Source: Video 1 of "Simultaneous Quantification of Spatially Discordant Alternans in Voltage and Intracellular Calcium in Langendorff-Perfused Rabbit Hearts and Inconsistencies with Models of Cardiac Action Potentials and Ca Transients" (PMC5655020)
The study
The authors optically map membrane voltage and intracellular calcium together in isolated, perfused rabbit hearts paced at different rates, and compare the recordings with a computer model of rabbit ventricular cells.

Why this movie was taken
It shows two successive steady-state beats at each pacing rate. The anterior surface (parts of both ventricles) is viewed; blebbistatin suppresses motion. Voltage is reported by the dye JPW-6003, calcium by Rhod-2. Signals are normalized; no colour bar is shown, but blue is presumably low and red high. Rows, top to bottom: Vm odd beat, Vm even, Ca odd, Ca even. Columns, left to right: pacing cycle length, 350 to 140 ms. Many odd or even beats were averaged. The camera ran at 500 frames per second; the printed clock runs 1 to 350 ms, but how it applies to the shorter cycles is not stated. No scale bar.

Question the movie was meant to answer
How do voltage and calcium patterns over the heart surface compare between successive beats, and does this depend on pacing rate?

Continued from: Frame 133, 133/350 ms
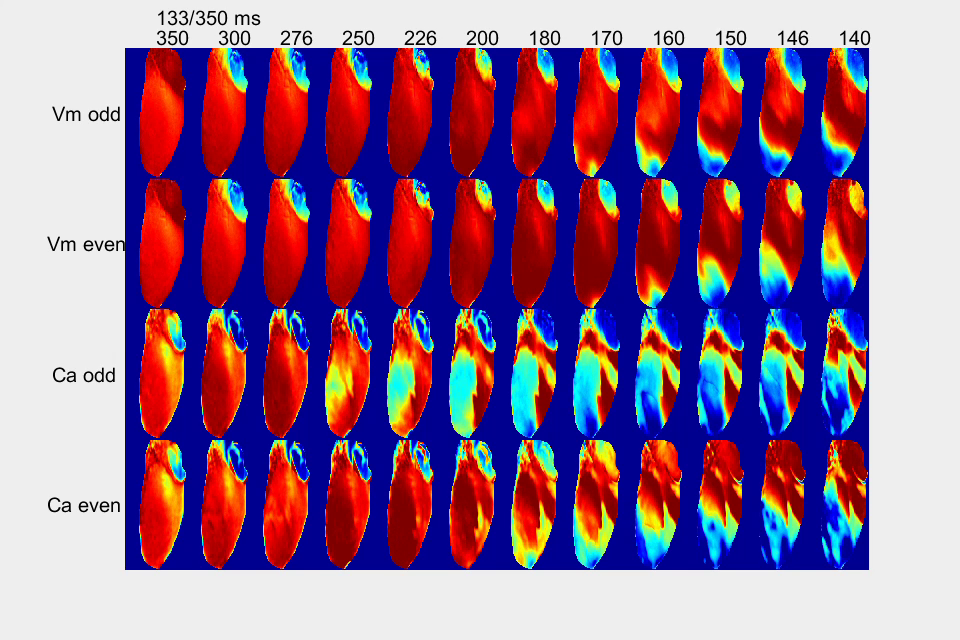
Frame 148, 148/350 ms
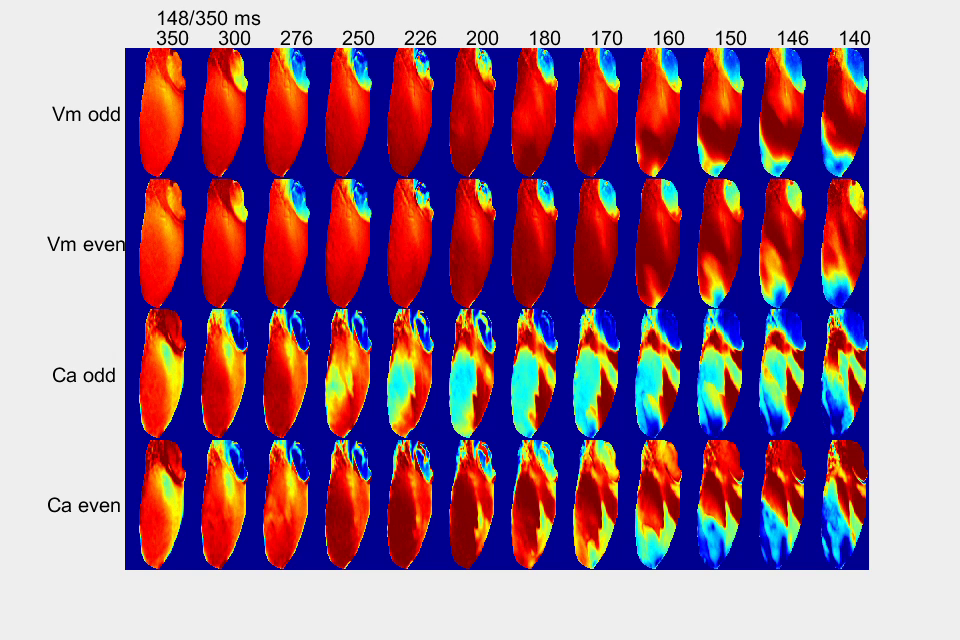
The ventricle now shows spatially discordant calcium alternans. As 180 ms even-beat release becomes near maximal over much of the left-hand free wall, Rhod-2 stays only intermediate in parts of the right-hand strip. On the odd beat, that strip is high while the free wall stays flat. At 200–180 ms, the boundary in calcium is sharp, although JPW-6003 shows both sides depolarized, so the two regions probably differ in calcium cycling rather than in whether they are excited. Even-beat release also spreads apically at 170 ms.

At 160 ms, voltage reaches almost the whole apex. If the clock is scaled, this is about 68 ms, again a modest slowing.

At 350 ms, voltage sags and calcium falls further toward the base on both beats. The presumed atrial flap reaches high calcium as its voltage eases. At 300 ms, it depolarizes on both beats at clock 141–148, about 121–127 scaled ms, similar to its delay at 350 ms. This supports time-locked, probably retrograde, activation.

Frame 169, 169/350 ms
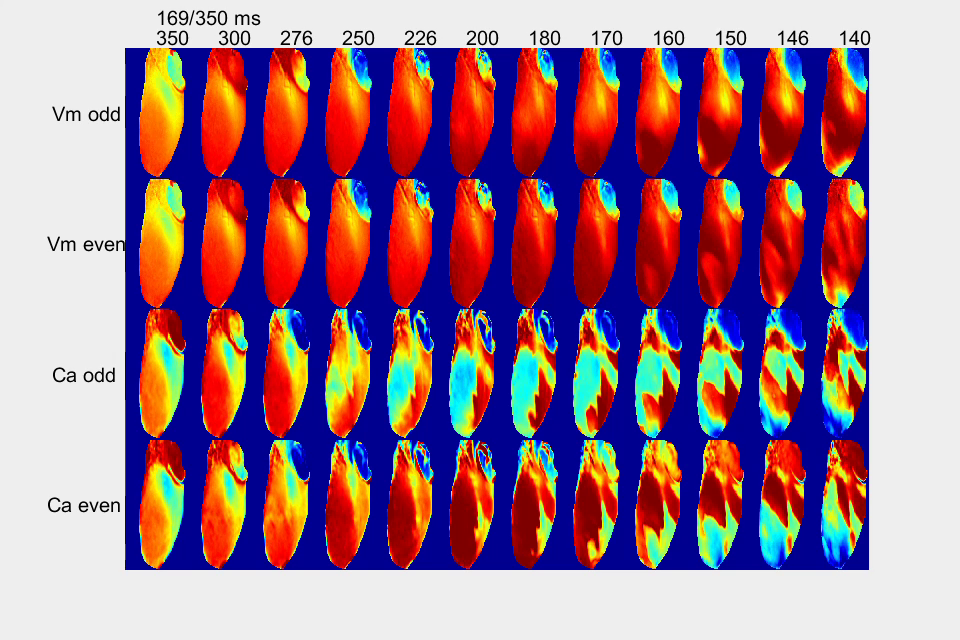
The fast-paced ventricle now shows calcium alternans that is discordant within the free wall itself. At 160–146 ms, Rhod-2 climbs strongly in a lower free-wall patch on the odd beat, while the muscle above stays intermediate. On the even beat the upper wall is high and much of the lower region stays low. This supports the early inference, from residue before even beats, that the apical region alternates out of phase. JPW-6003 partly follows: at 150 ms odd-beat voltage is highest toward the apex, even-beat voltage higher above. Steeper conduction or recovery gradients along the wave's path could create this reversal, as could local calcium-cycling differences. At 180 ms, by contrast, even-beat release now fills the free wall to the apex.

At 350 ms, repolarization deepens, most toward the base and right-hand side, with calcium falling similarly on both beats. The presumed atrial flap depolarizes at 276 ms about 130 scaled ms into each beat, with calcium still low, again fitting time-locked activation. At 300 ms its calcium now rises after voltage.

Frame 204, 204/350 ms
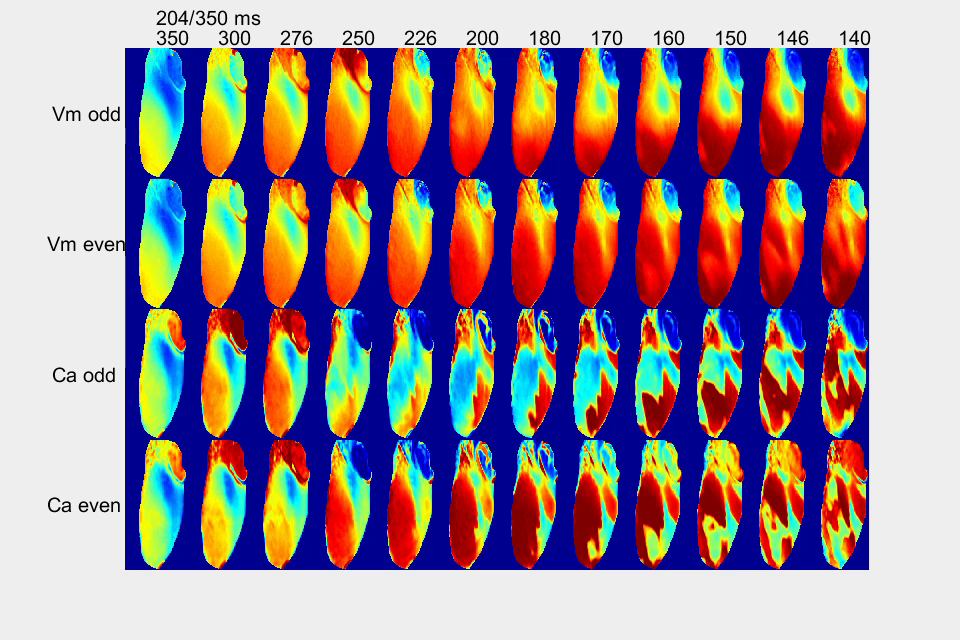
The slower-paced ventricle is repolarizing along its activation sequence. At 350 ms, JPW-6003 falls furthest around the base and right-hand strip, while the later-activated free wall and apex remain intermediate. Rhod-2 declines in much the same order on both beats, as SERCA and sodium-calcium exchange clear calcium.

At 180–146 ms, the upper wall repolarizes sooner on odd beats, where release was small, while the lower free wall stays depolarized and reaches near-maximal calcium at 160–146 ms. Voltage grades smoothly across sharp calcium borders, probably because gap junctions average it between neighbours. At 250–226 ms, however, the large-calcium even beat seems slightly more repolarized, possibly through calcium-dependent L-type inactivation.

A refinement: even-beat calcium also climbs in lower patches at 150–146 ms, so the apical region is a mosaic rather than uniformly out of phase. At 140 ms, the extreme apex completes depolarization only around 75–79 scaled ms, strengthening the case for slowed conduction.

The presumed atrial flap fires at 250 ms after about 141–146 scaled ms, suggesting lengthening retrograde delay.

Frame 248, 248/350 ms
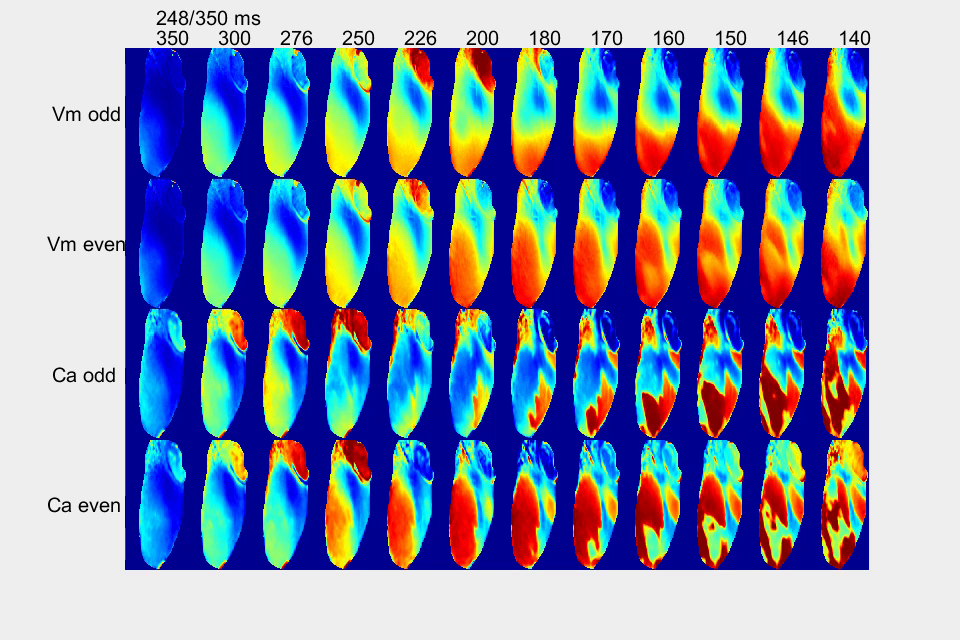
The fast-paced ventricle is now repolarizing unevenly, with action potentials outlasting in the regions that released most calcium. At 200–170 ms, JPW-6003 falls in the upper free wall on odd beats while the apical end stays depolarized; on even beats most of the free wall remains high. Large transients probably prolong the action potential by driving inward sodium-calcium exchange current. The even-beat voltage that was slightly lower at 250–226 ms has drawn level at 250 ms and overtaken at 226 ms, about 0.65 against 0.56. A large transient thus seems to lower the plateau early, as calcium-dependent L-type inactivation would, yet prolong the late phase. In modelling work the two beats stay in step when exchange current outweighs that inactivation (PMC3877395).

Rhod-2 stays near maximal in lower odd-beat patches at 160–146 ms, so calcium will probably persist into the next stimulus there. At 350 ms, voltage is almost fully recovered while calcium trails, matched on both beats.

The presumed atrial flap fires at 226 ms on both beats, but about 138 ms after the odd stimulus and about 160 ms after the even one. At 200 ms it has fired only on the odd beat, after about 136 ms. A delay that first alternates and then shortens as every second response drops out suggests 2:1 conduction.

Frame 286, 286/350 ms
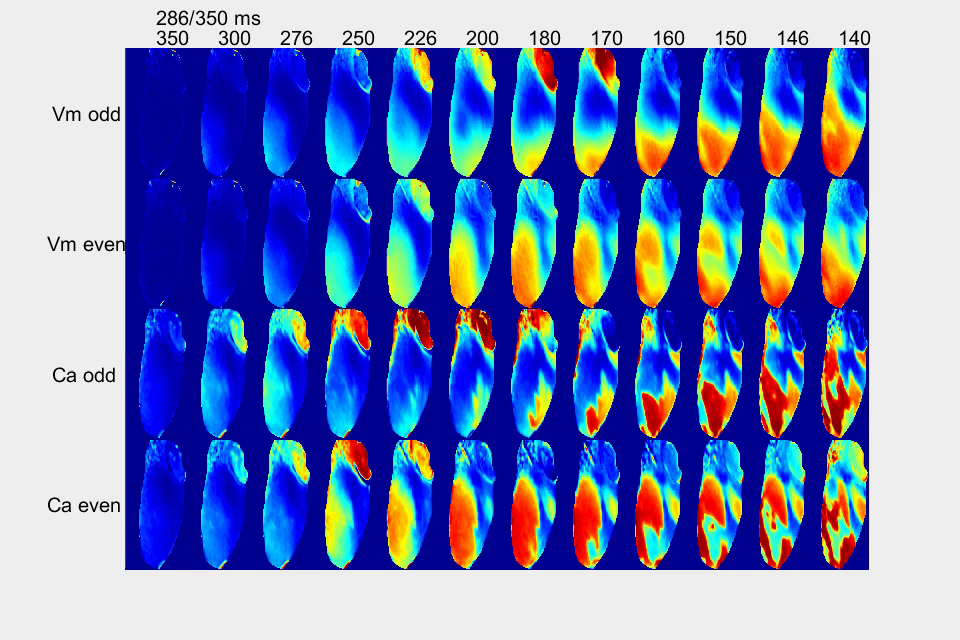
The ventricle is returning toward rest, but voltage alternans now follows calcium alternans more clearly. At 250 ms an even-beat voltage lead opens in the free wall, about 0.35 against 0.23. It is wider at 226–200 ms, where JPW-6003 falls further on odd beats and Rhod-2 stays high on even ones. This supports large transients prolonging repolarization, probably through sodium-calcium exchange.

At 160–140 ms the odd-beat lower wall is repolarizing while its calcium patches shrink only slightly. If the clock is scaled, the next stimulus is only about 25–30 ms away, so myocytes there will probably begin it incompletely recovered. At 350 ms voltage is at rest and calcium almost is, matched between beats.

The presumed atrial flap fires at 180 and then 170 ms, strongly only on the odd beat, about 130–140 scaled ms after the stimulus, while its calcium lags. This strengthens 2:1 retrograde conduction. Its early even-beat firing at 150–140 ms is then probably the delayed response to the preceding odd beat.

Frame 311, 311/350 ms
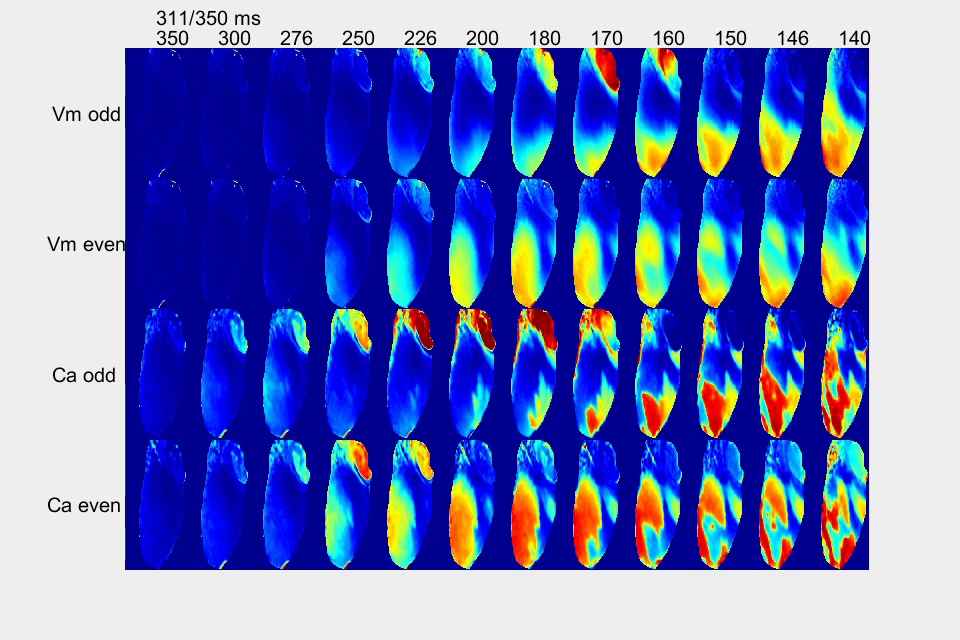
The ventricle is recovering fully at slow rates, while fast-paced muscle nears its next stimulus still depolarized. At 300 and 276 ms, JPW-6003 reports rest on both beats; Rhod-2 calcium trails, slightly higher after the odd beat, so faint alternans may begin there with the opposite labels.

At 250 ms the odd and even voltages differ little, but even-beat calcium stays intermediate across the free wall while odd-beat calcium is nearly cleared. Calcium thus alternates more than voltage, supporting calcium cycling as the probable driver. At 200–170 ms the even-beat free wall remains well depolarized with high calcium. This is the residue the next odd beat inherits: short recovery probably keeps release channels refractory and stores underfilled, so that beat releases little and repolarizes early, sustaining the alternation.

The presumed atrial flap now fires at 160 ms, on the odd beat only, about 138 scaled ms after the stimulus; at 170 ms its calcium rises after voltage. Both fit 2:1 retrograde conduction with a nearly constant delay.

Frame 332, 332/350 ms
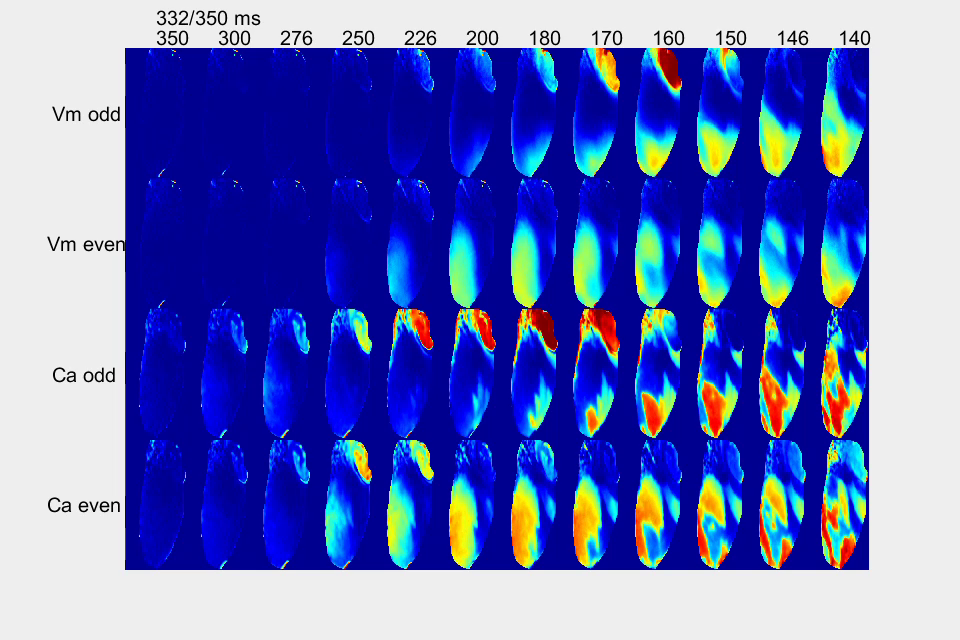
The fast-paced ventricle is repolarizing and clearing calcium side by side, but calcium started higher, so the next beat inherits more of it. At 200–170 ms, JPW-6003 and Rhod-2 in the even-beat free wall have each lost about a tenth of their range since clock 311, leaving voltage near a half and calcium near two thirds of maximum. Both residues therefore pass on at these rates. At 250 ms even-beat voltage is almost at rest but calcium is still about a third of peak, close to the state in which the odd beat began; here the inheritance is nearly all calcium. Potassium currents have probably closed the action potential while SERCA and sodium-calcium exchange lag. At 150–140 ms the lower wall stays partly depolarized on both beats, with calcium patches barely shrinking. If the clock is scaled, only 7–8 ms remain there, so those myocytes will be re-excited without a true diastole.

The presumed atrial flap is now fully depolarized at 160 ms and begins firing at 150 ms, again on the odd beat only, about 140 scaled ms after the stimulus. This supports reading its activity early in the 150 ms even beat as carry-over from the odd one. At 170 ms its calcium approaches maximum as voltage eases.

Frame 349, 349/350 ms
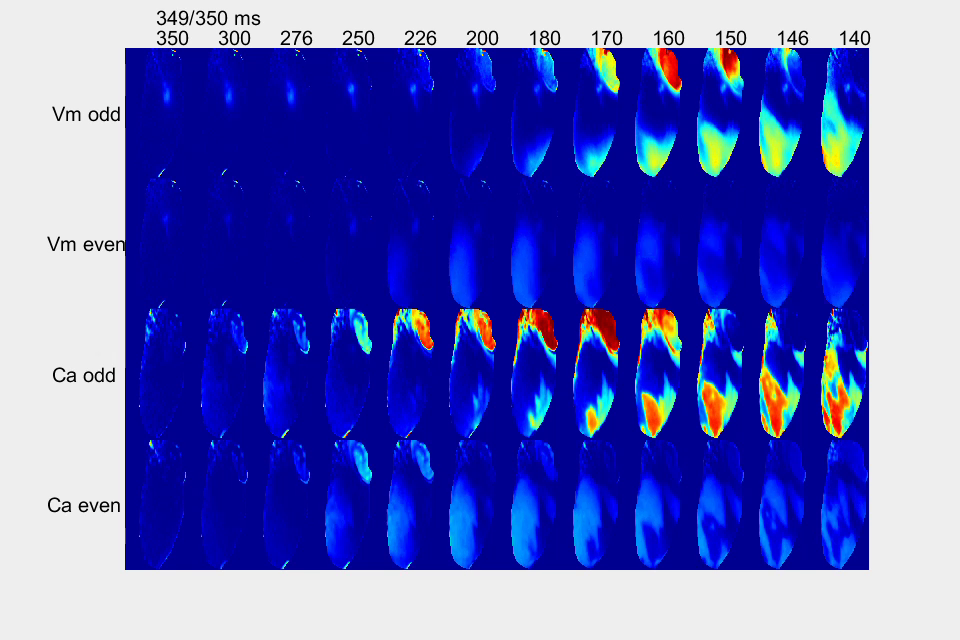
The ventricle is entering its next paced beat, and its fast-paced myocytes do so without a full diastole. JPW-6003 shows a faint basal focus reappearing at the end of the odd beat from 350 to at least 180 ms at nearly the same clock reading, strong support for a clock scaled to cycle length. At 180–140 ms, the apical end is still partly depolarized then, and odd-beat calcium patches persist at 160–140 ms, so sodium channels and release machinery there are probably incompletely recovered.

The even beat's voltage and calcium instead collapse together in every region within a few milliseconds, which is probably an end-of-trace processing effect, not sudden clearance. The residue at the start of the odd beat better shows what is carried over.

At 150 ms the presumed atrial flap reaches strong depolarization while its calcium stays low; at 160 ms calcium climbs after voltage. At 146 ms it begins firing only on the odd beat, about 140–145 scaled ms after stimulation, extending the probable 2:1 retrograde pattern.

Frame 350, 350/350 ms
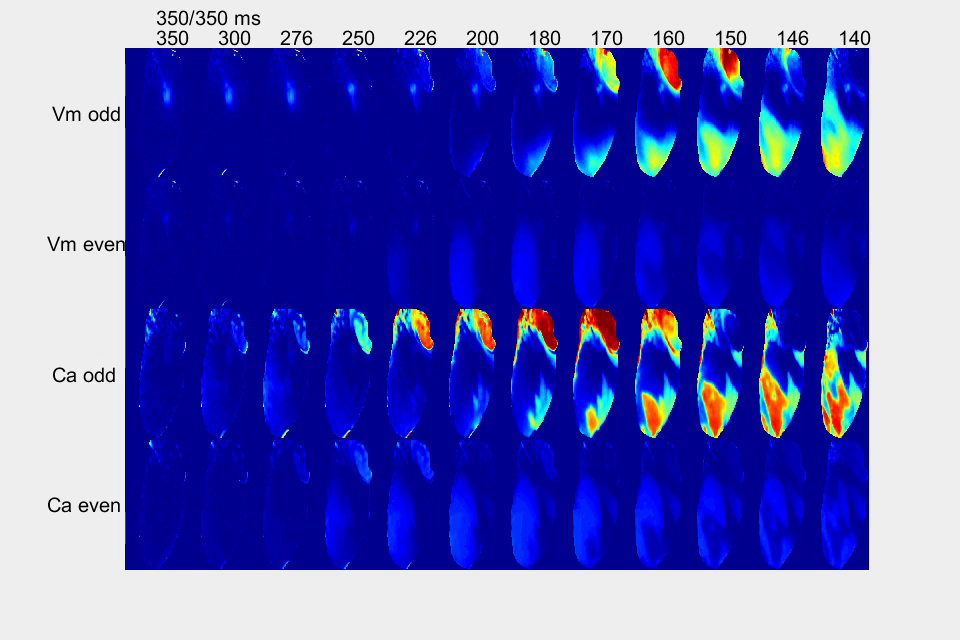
The ventricle barely changes over this last step: before the even beat, the fast-paced apical end is still partly depolarized and its calcium patches have not shrunk, while the basal pacing focus stays faint.

The even-beat signals lose a similar fraction of voltage and calcium everywhere, including the presumed atrial flap. Because tissues at different stages of recovery would not decay in step, this supports a processing effect. The spatial pattern survives the fading, though: from 170 to 146 ms, Rhod-2 is lowest after even beats in the lower-wall patches where odd-beat calcium is high, with sharp borders. This mirror image supports discordant calcium alternans.

Overall, successive beats match at 350 ms, and at 300–276 ms voltage still matches while calcium differs slightly in favour of the odd beat. Calcium alternates clearly from 250 ms while voltage differs less, and faster pacing divides the ventricle into regions of opposite phase, with conduction alternating too from 180 ms. Calcium cycling is therefore the probable driver at onset, although this movie alone cannot prove it.

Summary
Gap junctions carry each paced beat from the basal focus through the ventricle. Depolarization triggers sarcoplasmic reticulum calcium release; repolarization and slower calcium clearance then prepare the next beat. The clock is scaled to each cycle: every column completes one cycle, and each odd beat ends where the even one begins. At 350 ms pacing, JPW-6003 reports activation nearly complete by clock 53–64, Rhod-2 calcium is high throughout by 76, voltage is near rest by 248 and calcium almost is by 286.

At 250 ms, residual calcium precedes the odd beat (clock 1), and the free wall then releases less than on the even beat (104–133). The large-calcium beat repolarizes later, slightly at 250 ms and clearly from 226–200 ms (248–286), probably through sodium-calcium exchange. Faster pacing splits the ventricle into regions of opposite phase: by 248, odd-beat calcium is high in the right-hand strip and, from about 170 ms, the lower wall, while even-beat calcium is high in the upper wall. At 150–140 ms, the apical end is re-excited before repolarizing. The wave reaches the apex in about 50 ms down to 226 ms pacing and about 66–70 ms at 140 ms. From 180 to 160 ms the odd wave crosses the mid free wall 9–15 ms later than the even one; at 150–140 ms the even wave lags 6–9 ms in the lower wall and strip. Even-beat fading over the last eight or so clock units is probably a processing effect.

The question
The movie answers this clearly for pattern, only partly for mechanism. At 350 ms successive beats match in both signals. At 300–276 ms voltage matches, but calcium is slightly larger on the odd beat (clock 90–248). At 250 ms, calcium alternates clearly in the free wall, about 0.6 against 1.0, while voltage differs little until late repolarization (133, 286). From 226–200 ms, both alternate. The share of the ventricle opposing the main phase grows with rate, from about 4% at 226 ms and 16% at 200 ms to 45% at 140 ms (248): first a right-hand strip, then a lower free-wall patch, finally a mosaic. Calcium cycling is the probable driver at onset, because alternation appears in fully depolarized muscle whose voltage hardly differs. In other rabbit hearts, too, store release alternated before action potential duration or store load did, pointing to ryanodine receptor refractoriness (PMC8144333). Normalization, apparently pixel by pixel over each pair of beats, prevents comparing amplitudes between regions or rates, and odd/even labels may be arbitrary between rates.

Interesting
1. The presumed atrial flap fires about 118 ms after the stimulus at 350 ms, lengthening to about 143 ms at 250 ms. At 226 ms the delay splits, about 138 and 160 ms on odd and even beats. From 200 ms it fires once per two beats, about 135 ms after the odd stimulus, lengthening again to about 145 ms by 150 ms. The companion apex-paced movie also shows one firing per beat at slow rates and one per two at fast rates. This fits retrograde atrioventricular conduction that slows and then falls to 2:1. I am fairly confident of the pattern, less of the anatomy. Atrial electrograms before and after nodal ablation would test it.

2. The right-hand calcium border stays in nearly the same place from 226 to 140 ms, whereas the out-of-phase lower patch enlarges with rate. A fixed border might suggest fixed tissue differences, but in the companion apex-paced movie the opposing region at 180–170 ms lies across the base instead. The borders therefore probably depend on the path of the wave, through conduction or recovery gradients, at least in part. Confidence is moderate; pacing from several sites in one heart and overlaying the borders would test it.

3. At 300–276 ms, odd-beat calcium is slightly higher with no clear voltage difference; at 276 ms the gap exceeds a tenth of the range in about a quarter of the ventricle (248), centred on the free wall that alternates strongly at 250 ms. Calcium alternans therefore probably begins before 250 ms, with reversed labels. Confidence is moderate; unaveraged traces with repeat statistics, then altered SERCA or ryanodine receptor activity, would test it.

